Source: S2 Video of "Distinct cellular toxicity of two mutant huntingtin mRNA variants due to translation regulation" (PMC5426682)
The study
The human HTT gene, mutated in Huntington's disease, makes two mRNAs that encode the same protein but carry a short or a long 3′ untranslated region (3′UTR). The authors express a huntingtin fragment from constructs with either 3′UTR in cultured cells and compare what happens to the mRNA, the protein and the cells.

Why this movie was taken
It is one of four movies (normal or expanded glutamine tract, short or long 3′UTR) used to follow protein synthesis. Live HEK293 cells were transfected with pExon1Q23-Kaede-A*B: the normal exon1 fragment (23 glutamines) tagged with Kaede, with the long 3′UTR (first polyadenylation site mutated). About 24 h later, 405 nm light for 2 min irreversibly converted existing Kaede from green to red. Green, the only colour visible here, reports unconverted Kaede, used as the measure of newly made protein. Single panel, confocal, 40X oil objective; one frame every 10 min for 8 h according to the methods (49 frames fit this). No printed clock or scale bar.

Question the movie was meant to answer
How does the green Kaede signal in the cells behave over the hours after photoconversion?

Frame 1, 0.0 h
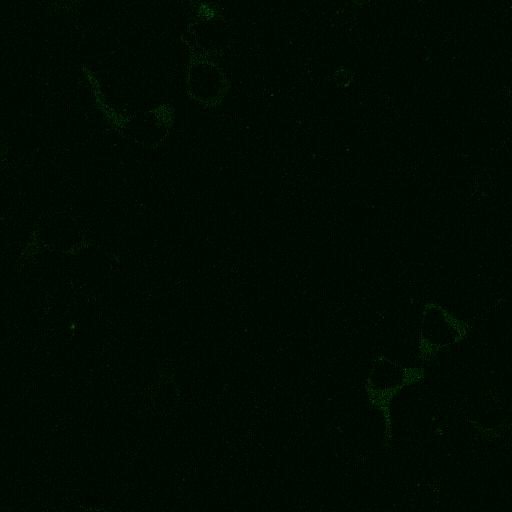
These HEK293 cells act as a readout of translation from one mRNA. Transfected cells transcribe the plasmid in the nucleus and export an mRNA carrying the long HTT 3′UTR, and cytoplasmic ribosomes translate it into the 23-glutamine exon1 fragment fused to Kaede. The 3′UTR leaves the protein sequence unchanged, but it can bind proteins and microRNAs that alter the message's stability, location or translation. Violet light cleaves Kaede's backbone beside the chromophore, irreversibly shifting its emission, so the old pool drops out of this channel. Any later rise should come from newly made fusion whose chromophore has matured, less whatever is degraded; the signal is therefore net accumulation and lags synthesis.

The cells now start near zero: conversion has left unconverted Kaede so scarce that they are barely detectable without brightening. The remainder is probably incompletely converted protein plus a little that has matured since. It fills the cytoplasm and the tapering processes of a few scattered cells, while their large oval nuclei stay dark. That exclusion fits a fusion too large to diffuse freely through nuclear pores, since Kaede forms tetramers, and exon1's N-terminus is known to promote nuclear export. No cell shows a clear inclusion, as expected for a normal-length glutamine tract.

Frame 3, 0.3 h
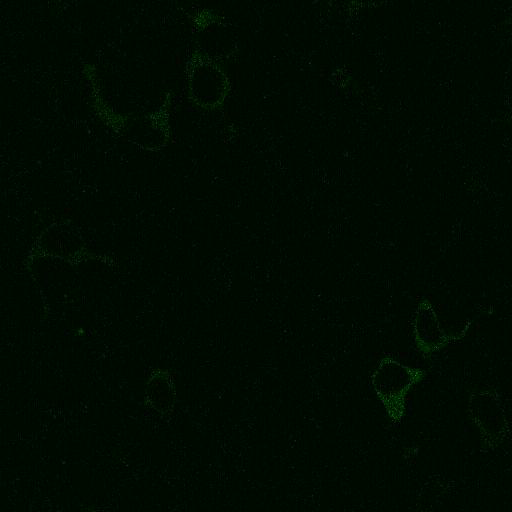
The cells are beginning to refill their unconverted Kaede pool. In the neighbouring pair of expressing cells, the lower cell's cytoplasm is already about 70% brighter than at the start and the upper cell's about a third brighter, and cells barely traceable before now show complete cytoplasmic rings around dark nuclei. Twenty minutes is short compared with translation plus chromophore maturation, so much of this first gain probably comes from fusion translated before the flash: without a finished chromophore it could not be converted, and it is only now maturing. Protein made since then should contribute increasingly. Part of the gain may instead reflect cells shifting into the thin confocal slice, especially those that newly appeared.

The pair also remodels. The lower cell loses its long thin process from the plane by 0.2 h, leaving a broad, bright wedge of cytoplasm; the upper cell narrows around its nucleus and shows a slender, curved process. Such actin-driven retraction and protrusion is normal for HEK293 cells and suggests that these cells tolerated the violet light, but it also redistributes cytoplasm, so local brightening alone does not measure synthesis.

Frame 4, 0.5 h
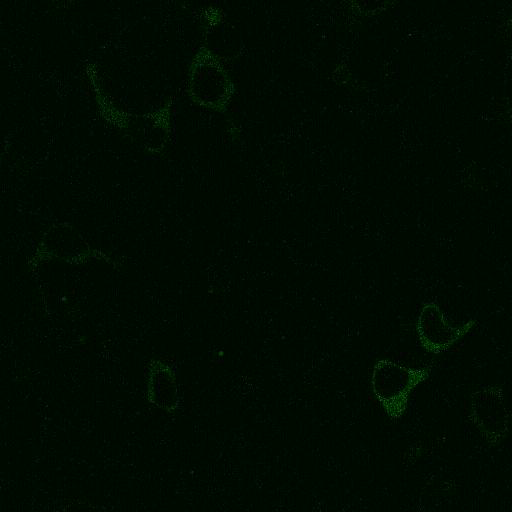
The refilling continues and is shared: within ten minutes cytoplasmic signal rises by roughly a fifth to two-fifths in the pair, the ring-shaped cell near the top, the branched cell beside it and the faint mid-left and right-edge cells, and by more in the lower-left cell. The rates look alike but the levels do not, since the mid-left cell and the one beside the pair remain barely detectable. Because the whole field had the same flash and the same wait, that spread probably reflects how many plasmids, and so how much mRNA, each transfected cell carries, although depth in the confocal slice also matters. Ten minutes is still too short to separate new translation from late chromophore maturation.

The fusion stays spread through the cytoplasm, with nuclei dark and no clear inclusions. In the pair, the upper cell draws its slender, curved process into a shorter, thicker, straighter one, and its nuclear outline broadens. The lower cell keeps its wedge and its arm toward the neighbour. The wedge brightens with little change in shape, so redistribution alone is a less likely explanation there.

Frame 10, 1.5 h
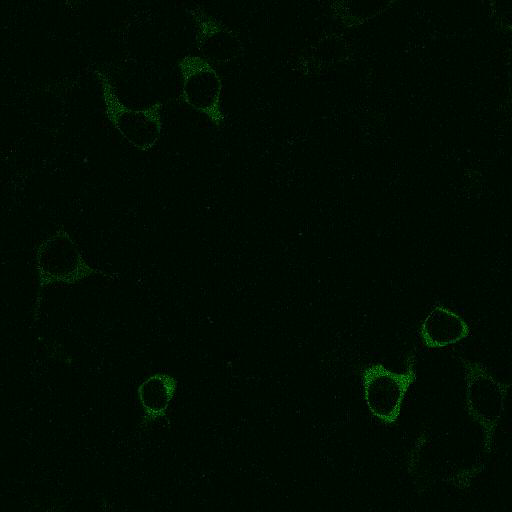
The cells are now steadily accumulating unconverted fusion, and an hour on, fresh translation probably supplies a growing share as the pre-flash immature pool runs out. The gain is gradual and shared: the pair, the two upper cells, the mid-left cell and the cell beside the pair all brighten despite changing shape independently, which makes focus or redistribution alone unlikely. The mid-left and right-edge cells still lag, consistent with unequal plasmid dose. The lower-left cell gains strongly, but it also rounds from a narrow oval into a compact ring, so thicker cytoplasm probably adds to its rise.

The pair's cells join through a slender cytoplasmic process from 0.8 to 1.2 h, which then thins and fades from the plane as the upper cell becomes a compact ring; contact or true continuity cannot be distinguished. The right-edge cell extends a long process by 1.3 h. Nuclei stay dark and no inclusion appears, so the new protein remains diffuse.

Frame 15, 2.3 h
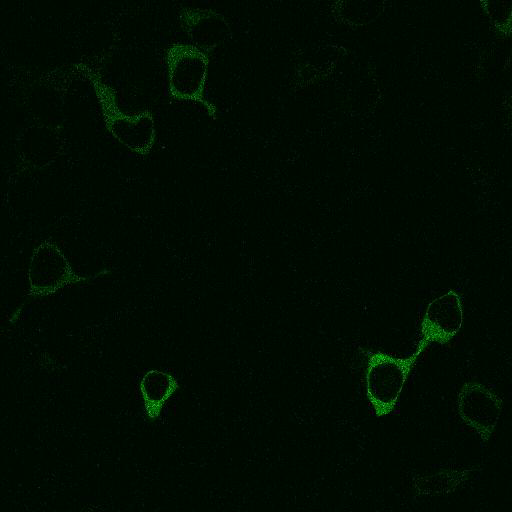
The cells keep adding unconverted fusion faster than they lose it, and nearly two hours after maturation of the pre-flash pool began, new translation is probably the main source. Since 1.5 h the cytoplasm has brightened by about a third in the pair, the two upper cells, the mid-left cell and the right-edge cell, and has nearly doubled in the lower-left cell; very faint rings are emerging among weak expressers. The similar proportional gain in bright and dim cells fits unequal mRNA dose with broadly similar kinetics, so the inequality between cells persists, while the lower-left cell climbs faster than the rest.

The pair re-forms its link by 1.8 h and keeps it. The upper cell meanwhile polarises: its even ring becomes a thick cytoplasmic cap facing the neighbour, with only a thin rim around the far side of the nucleus. Brightness there therefore partly reflects where cytoplasm gathers. The right-edge cell also reaches the upper cell with a fine process at 1.8 h, then withdraws it and rounds up by 2.3 h. It stays dim, giving no sign of protein transfer, though the contact was brief. Nuclei remain dark and no inclusions form.

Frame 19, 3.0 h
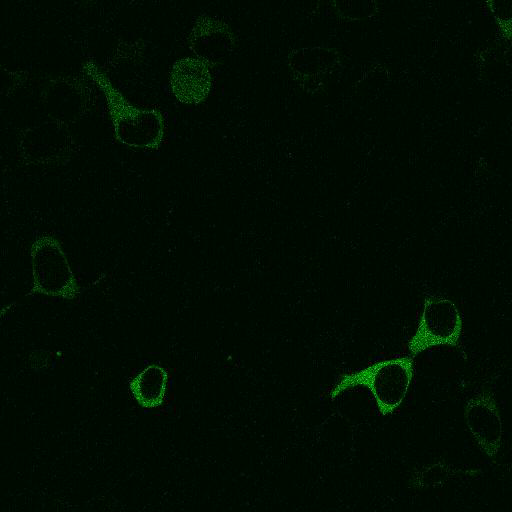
The ring-shaped cell near the top is probably entering mitosis. It still has a dark nucleus at 2.5 h. By 2.7 h cytoplasm indents that space and the cell's tail shortens; by 2.8 h the cell is rounder with patchy signal inside, and by 3.0 h it is a smooth disc filled with fusion. Nuclear envelope breakdown would let the excluded fusion mix through the former nuclear space while cortical tension rounds the cell. No chromosome-shaped shadow is visible, so a confocal slice passing above the nucleus of a rounding cell, or early cell death, remains possible; daughter cells would settle it. Spreading through a larger area dilutes the signal, so its dimmer look need not mean less synthesis.

Elsewhere net accumulation continues but is diverging between cells: since 2.3 h the mid-left cell's rim brightens by about a quarter and the pair's by about a fifth, whereas the lower-left cell's steep climb has nearly stopped, as if its production and losses are coming closer to balance. The pair's lower cell pushes a thick arm away from its neighbour, while their link beads, thickens, then narrows to a point contact. No intracellular inclusion is evident.

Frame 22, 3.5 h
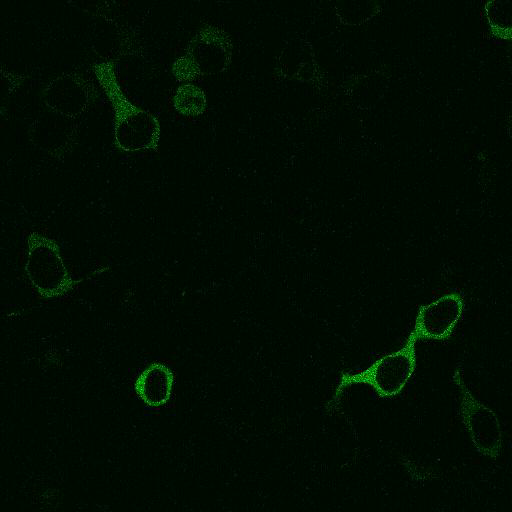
The rounded cell near the top is dividing, which settles the earlier doubt in favour of mitosis over cell death or a slice above the nucleus. At 3.2 h a dark bar crosses the fusion-filled disc, as expected if a condensed metaphase plate excludes the fusion once the nuclear envelope has gone. By 3.3 h the cell is pinching, with a curved shadow in the larger lobe, and by 3.5 h two smaller round bodies sit side by side. The lower one retains the curved shadow, probably its segregated chromosomes; the dimmer upper one shows none, perhaps because the slice misses them. Both daughters inherit the diffuse fusion, so division partitions the pool without adding new protein.

The pair's link nearly breaks at 3.2 h, then thickens into a bridge as the upper cell's cap thins, suggesting cytoplasm moves into it. The right-edge cell extends a process but stays dim. Net accumulation continues in the weaker cells, where the mid-left and right-edge rims brighten by roughly 15%, while remodelling obscures any gain in the pair; interphase nuclei remain dark and inclusions absent.

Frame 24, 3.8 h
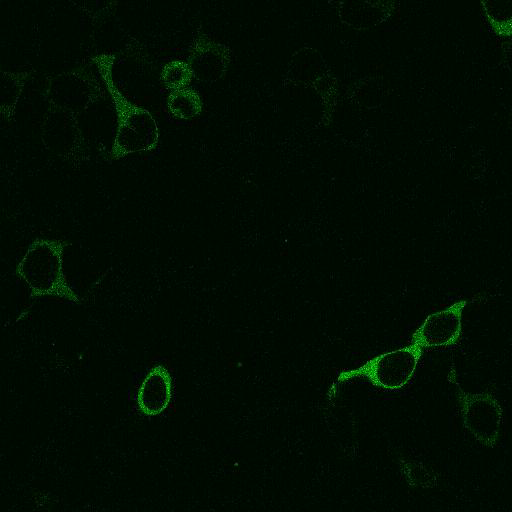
The new daughter cells are probably finishing mitotic exit and rebuilding nuclei. By 3.7 h each has a rim of fusion around a dark centre, including the upper daughter, whose missing shadow at 3.5 h therefore probably reflected the slice passing it by. Condensed chromosomes alone would exclude the fusion, so the dark centres do not prove that the envelopes have closed; the lower daughter's remains curved and small at 3.8 h. Both cells are still round and touching, not yet respread, and their rims look brighter partly because the fusion is confined to less cytoplasm.

The pair keeps remodelling: the bridge narrows at 3.7 h while the lower cell's outer arm swells, then the arm thins and the cell bodies meet through a short, broad contact. The upper cell draws out a pointed process on its far side. The mid-left cell spreads into an angular shape yet its rim brightens rather than dims, so net accumulation there is likelier than mere compaction. The right-edge cell's process thins. Gains elsewhere are not clear over these twenty minutes; interphase nuclei stay dark and no inclusion appears.

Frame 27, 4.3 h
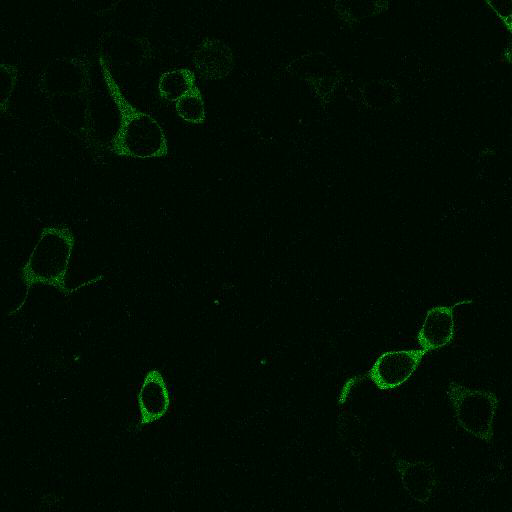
The daughter cells are rebuilding interphase nuclei and beginning to respread. By 4.0 h their dark centres are larger and rounder, and by 4.3 h smooth nuclear spaces fill most of each cell while the outlines turn angular. That fits chromosomes decondensing inside closed envelopes that import protein and swell while the fusion stays outside. The daughters remain in contact, and their rims dim slightly, probably from spreading rather than lost protein.

The weak expresser beside them may be entering mitosis: its dark nucleus at 3.8 h gives way to patchy signal at 4.0 h, then a round disc whose centre is still a little darker at 4.2 h and is nearly evenly filled by 4.3 h, the same order in which the first cell lost its nuclear boundary. No distinct chromosome plate shows, so a slice above its nucleus remains possible.

In the pair, the lower cell's arm thins to a faint neck behind a swollen tip, which probably stays attached out of plane, and the bridge narrows to a point contact. The mid-left cell extends two slender processes. Net accumulation is not clear over this half hour, and no inclusion is evident.

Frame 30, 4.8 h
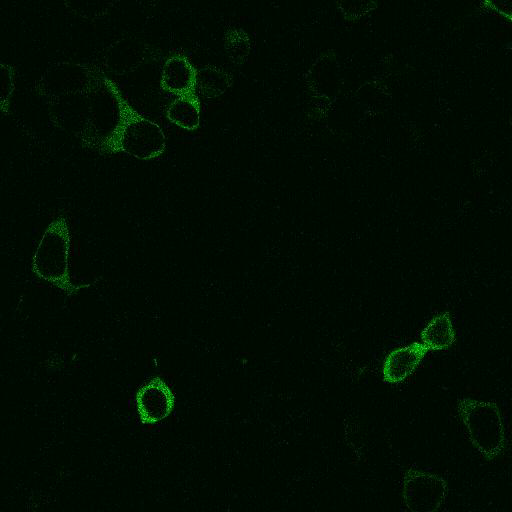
The weak expresser beside the daughters has probably divided, which favours mitosis over the slice-above-the-nucleus explanation. At 4.5 h its disc has become a smaller body with a dark shadow and a narrow lobe on top, much like the first cell as it pinched, so this is probably anaphase or cytokinesis. By 4.7 h two small bodies replace it, and by 4.8 h they have moved apart. Each now has a darker centre, faint in the one touching the older daughters and sited below a bright cap of cytoplasm in the farther one, as expected if nuclei are re-forming. No metaphase plate was caught, so the stage remains an inference. The older daughters enlarge and join through a broader contact, consistent with continued respreading.

The pair compacts: the upper cell's pointed process and the lower cell's swollen tip fade as the bridge thickens. Haze over both nuclei at 4.7 h, partly cleared by 4.8 h, more likely reflects a slice near the nuclear edge than nuclear entry. The lower-left cell briefly grows a tail, then rounds.

Dim cells at the lower right show clearer rims, suggesting slow accumulation, but remodelling obscures gains elsewhere. No inclusion is evident.

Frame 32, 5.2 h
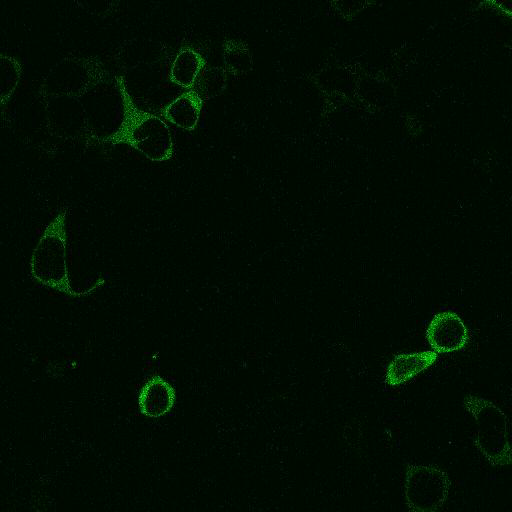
The two dim cells near the older daughters now both look like interphase cells, strengthening the case that their parent divided. The farther one, which had only a small hollow beside its cytoplasmic cap at 4.8 h, shows a complete rim around a dark centre by 5.0 h and keeps it at 5.2 h, as expected once a rebuilt nucleus excludes the fusion. The older daughters part at 5.0 h and become angular around large nuclei, so their broader contact was temporary.

The pair's upper cell reveals a clear, round nucleus as its cytoplasm becomes a complete ring, supporting the earlier reading that nuclear haze came from the slice. Haze instead crosses the lower cell's nucleus as that cell tapers, and their bridge narrows to a point. The mid-left cell lengthens a thin process with a swollen tip, probably through actin-driven protrusion.

Expression stays unequal. The upper cell's stronger ring may reflect its slice as much as synthesis, so net accumulation remains unclear; no inclusion is evident.

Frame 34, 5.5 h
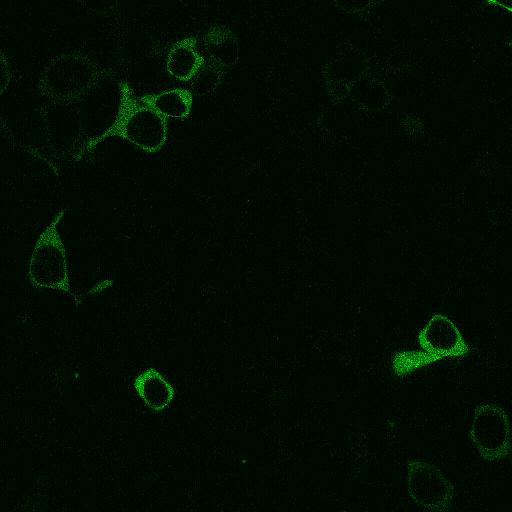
The older daughter cells are behaving as interphase cells again, spreading and making new contacts. The lower one turns from a ring into a tapered cell whose cytoplasm reaches its branched neighbour by 5.5 h, while that neighbour lengthens a process on its far side; contact does not show that they share protein. The farther dim daughter now has a cap of fusion beside a larger dark nucleus, further supporting division of its parent.

The pair's lower cell shows a distinct nucleus at 5.3 h, then becomes an evenly filled wedge at 5.5 h. It has not rounded, so a slice missing the nucleus is likelier than mitosis. The upper cell gathers cytoplasm at their broadening contact. The mid-left cell's swollen tip enlarges, then seems isolated as its neck fades, probably leaving the plane, though severing is possible. The right-edge cell retracts into an oval ring.

These shifts again obscure net accumulation; the fusion remains diffuse, without a clear inclusion.

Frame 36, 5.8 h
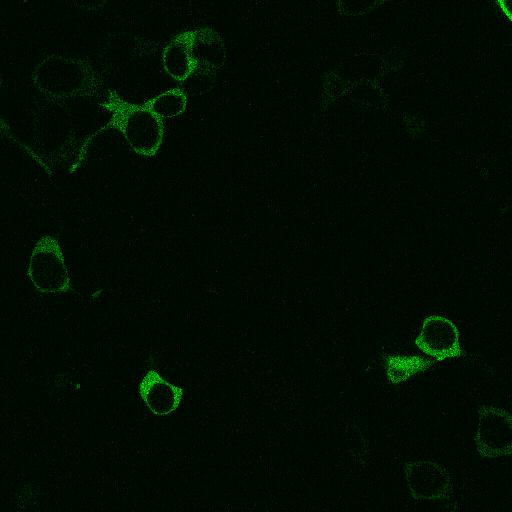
The mid-left cell is pulling in its processes, probably as adhesions release and actomyosin contracts its cortex. Its upper process shortens to a faint stub by 5.7 h and is gone by 5.8 h, leaving a blunt cap of fusion-rich cytoplasm. The isolated tip on its other side shrinks to a sliver without visibly rejoining, so withdrawal from the plane and loss of a severed fragment both remain possible.

The branched cell instead keeps exploring: it draws one arm into a long, thin process while the other end splays into short points. The older upper daughter enlarges and gathers cytoplasm toward its dim neighbour, still consistent with respreading.

In the pair, the lower cell's wedge regains a small dark area by 5.8 h, probably the nuclear edge, which further favours a slice missing the nucleus over mitosis. Their contact narrows again. The lower-left cell turns from a ring into an angular shape.

Rims show no consistent brightening over twenty minutes, so net accumulation stays unclear; the fusion remains diffuse without inclusions.

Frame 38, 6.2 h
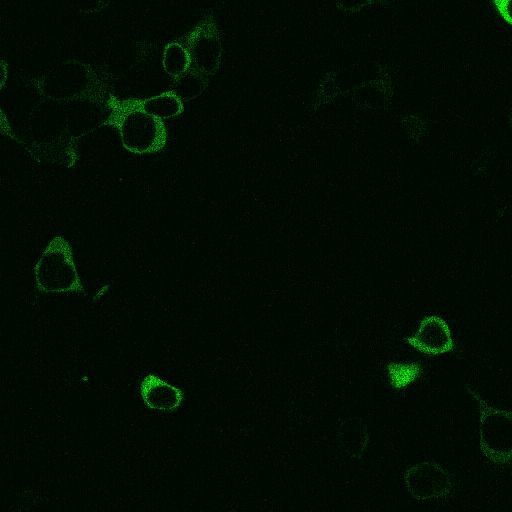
The pair's cells have separated, and the lower one is contracting, probably as adhesions release and cortical actomyosin pulls its cytoplasm inward. Its narrow contact is gone by 6.0 h, and the wedge shortens into a compact triangle. The fusion looks brighter there as the cell compacts, so concentration or greater thickness may explain more than synthesis does. Its small dark area fades by 6.2 h. The angular outline still favours a slice missing the nucleus, but early mitotic rounding is possible again. The upper cell keeps a clear nucleus and draws out a short point.

The branched cell's process looks cut at 6.0 h, yet a fine thread reaches its tip at 6.2 h, showing that a neck can thin or leave the slice without severing. The mid-left cell's isolated tip lengthens rather than vanishing, which makes hidden attachment more plausible there too. That cell spreads into a triangle, and the right-edge cell extends a process.

Net accumulation remains unclear; no inclusion is evident.

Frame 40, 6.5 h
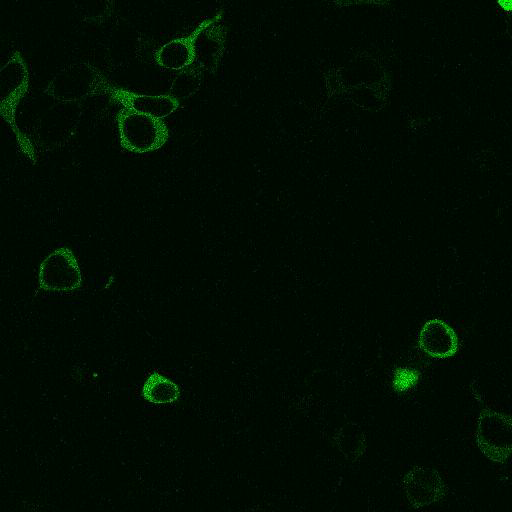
Several cells are drawing in their edges while others extend, which fits independent remodelling better than a uniform focus shift. The branched cell has given up its branches: its fine thread disappears, its tip fades to a speck by 6.3 h, and the cell becomes a compact ring around a round nucleus. The pointed cytoplasm beside it now continues from the older lower daughter, which flattens over it into a tapered cell. In the separated pair, the upper cell's point dwindles at 6.3 h and the cell is a smooth ring by 6.5 h. The lower cell shrinks from a triangle into a small, irregular, evenly filled body. A mitotic cell would be expected to form a larger, smooth disc, so a slice near the top of a contracting cell is likelier, though early mitosis or damage cannot be excluded.

The older upper daughter, the small ring-shaped cell nearest the top, instead gathers cytoplasm on one side and draws it into a long process by 6.5 h, probably through actin-driven protrusion.

A cell at the left edge moves into view with its tapering tail; its added signal reflects migration, not new synthesis. Nuclei still exclude the fusion where sectioned, net accumulation remains unclear, and no inclusion is evident.

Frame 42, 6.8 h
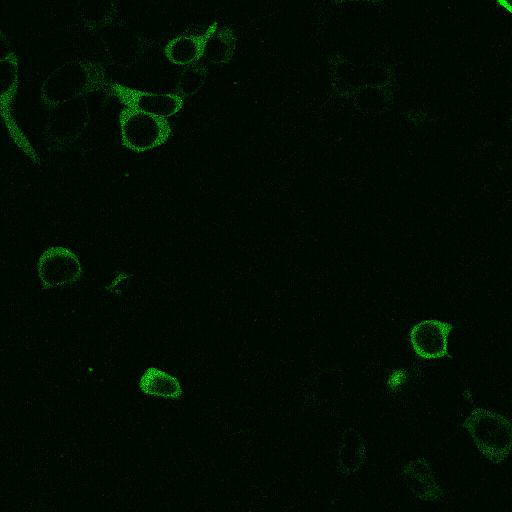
The pair's lower cell is still withdrawing from the optical slice: its evenly filled profile shrinks to a small, soft-edged oval by 6.8 h. A mitotic cell would have widened into a smooth disc, so mitosis now looks unlikely. The slice is probably grazing the top or bottom of the cell, though shrinkage from damage cannot be excluded. The upper cell instead grows a corner at 6.7 h and by 6.8 h has two points with an inward-curving edge between them, as expected if cortical tension pulls the membrane between two adhesion sites.

The small ring-shaped cell near the top retracts and thickens its process. The mid-left cell rounds, while its isolated tip sprouts short branches, so that piece retains active protrusion whether it is attached out of plane or severed. The right-edge cell moves further into view.

Faint rims are clearer in weak expressers at upper left, but slice position could explain this; net accumulation remains unclear, and no inclusion is evident.

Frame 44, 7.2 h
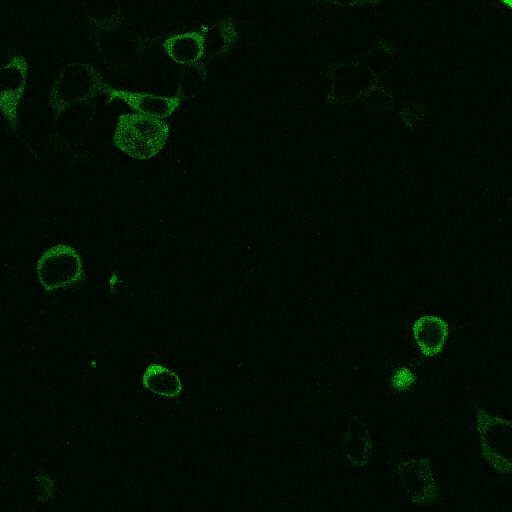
The formerly branched cell, now compact and pressed against the tapered older daughter, has probably entered mitosis. Its nucleus still excludes the fusion sharply at 7.0 h; by 7.2 h fusion fills the former nuclear space, as expected once nuclear envelope breakdown lets cytoplasm mix in. Its earlier loss of branches and rounding fit preparation for division. The profile widens slightly, whereas a slice passing above the nucleus would usually narrow it, and the touching neighbour keeps a clear nucleus. The darker patches inside may be condensed chromosomes, but no plate is visible yet and the outline is still angular. Its dimmer cytoplasm fits dilution through that space rather than halted synthesis.

Other cells are retracting. The small ring-shaped cell's process pinches into a bead, then a speck; the left-edge cell's tail fades as its base thickens; and the separated pair's upper cell loses both points. The pair's lower cell almost vanishes at 7.0 h and returns at 7.2 h as a rounder but still small, soft-edged spot; such a quick return favours a grazing slice over mitosis or steady shrinkage.

The mid-left and right-edge rims brighten by about a tenth, a gain small enough for slice and shape to explain, and no inclusion is evident.

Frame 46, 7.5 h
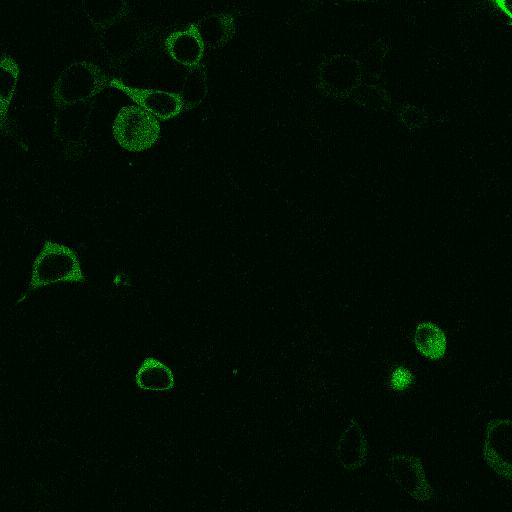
The formerly branched cell, rounded beneath the tapered older daughter, is progressing into mitosis, as proposed at 7.2 h. It loses its remaining corners and becomes a smooth, fusion-filled disc by 7.3 h, as expected when adhesions loosen and cortical tension rises, and a broad dark patch already lies inside it. By 7.5 h the disc is slightly smaller and the patch has gathered into a blurred, elongated centre, probably condensed chromosomes congressing and excluding the fusion. No sharp plate or furrow is visible yet, so the exact stage is uncertain.

The pair's upper cell also gains signal across much of its nuclear space from 7.3 h, but it neither enlarges nor forms a disc. A slice near the nuclear edge is likelier than envelope breakdown, though early mitosis is possible. The lower cell stays a small, soft-edged spot.

The mid-left cell changes from a ring to an angular shape and extends a process, and its rim jumps by nearly half at 7.3 h. Ten minutes is too short for its earlier slow gain to produce that, so thicker cytoplasm in the slice is the likelier cause. The right-edge cell extends a process at 7.3 h and rounds by 7.5 h. A much brighter cell moves further into view at the upper-right corner, probably carrying more plasmid. No inclusion is evident.

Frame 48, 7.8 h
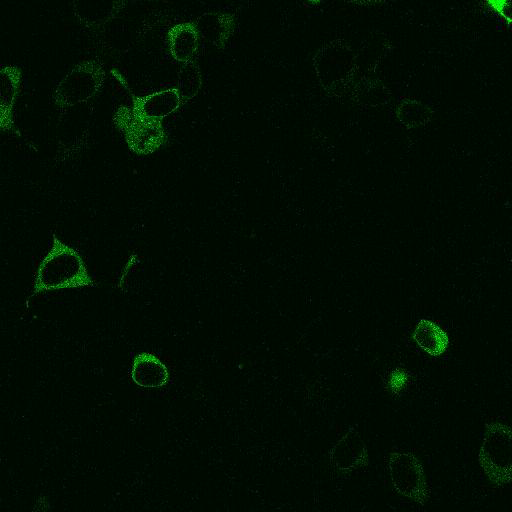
The rounded cell beneath its tapered neighbour is moving from metaphase toward division, confirming the mitosis suspected at 7.2 h. By 7.7 h its dark centre has sharpened into a slanted bar, as expected when condensed chromosomes align on a plate and exclude the fusion. By 7.8 h a lobe bulges on one side while irregular shadows, roughly parallel to that plate, lie toward the opposite end. This fits anaphase chromosomes moving apart, but the second set is not visible, so the lobe could be the other daughter's cytoplasm or a cortical bleb; no complete furrow is seen.

The pair's upper cell regains a dark nuclear area as its outline turns angular, which favours a slice near the nuclear edge over early mitosis. The mid-left cell pulls out a pointed process, and its isolated piece stretches into a slender rod, still actively changing shape.

The mid-left cell's rim brightens again, by about a fifth since 7.5 h, and is now more than twice as bright as at 3.0 h, so it has probably kept accumulating fusion even if slice and shape set the size of the latest step. The lower-left cell, by contrast, is no brighter than at 3.0 h. Weak expressers show clearer rims at right, but slice position could explain that. No inclusion is evident.

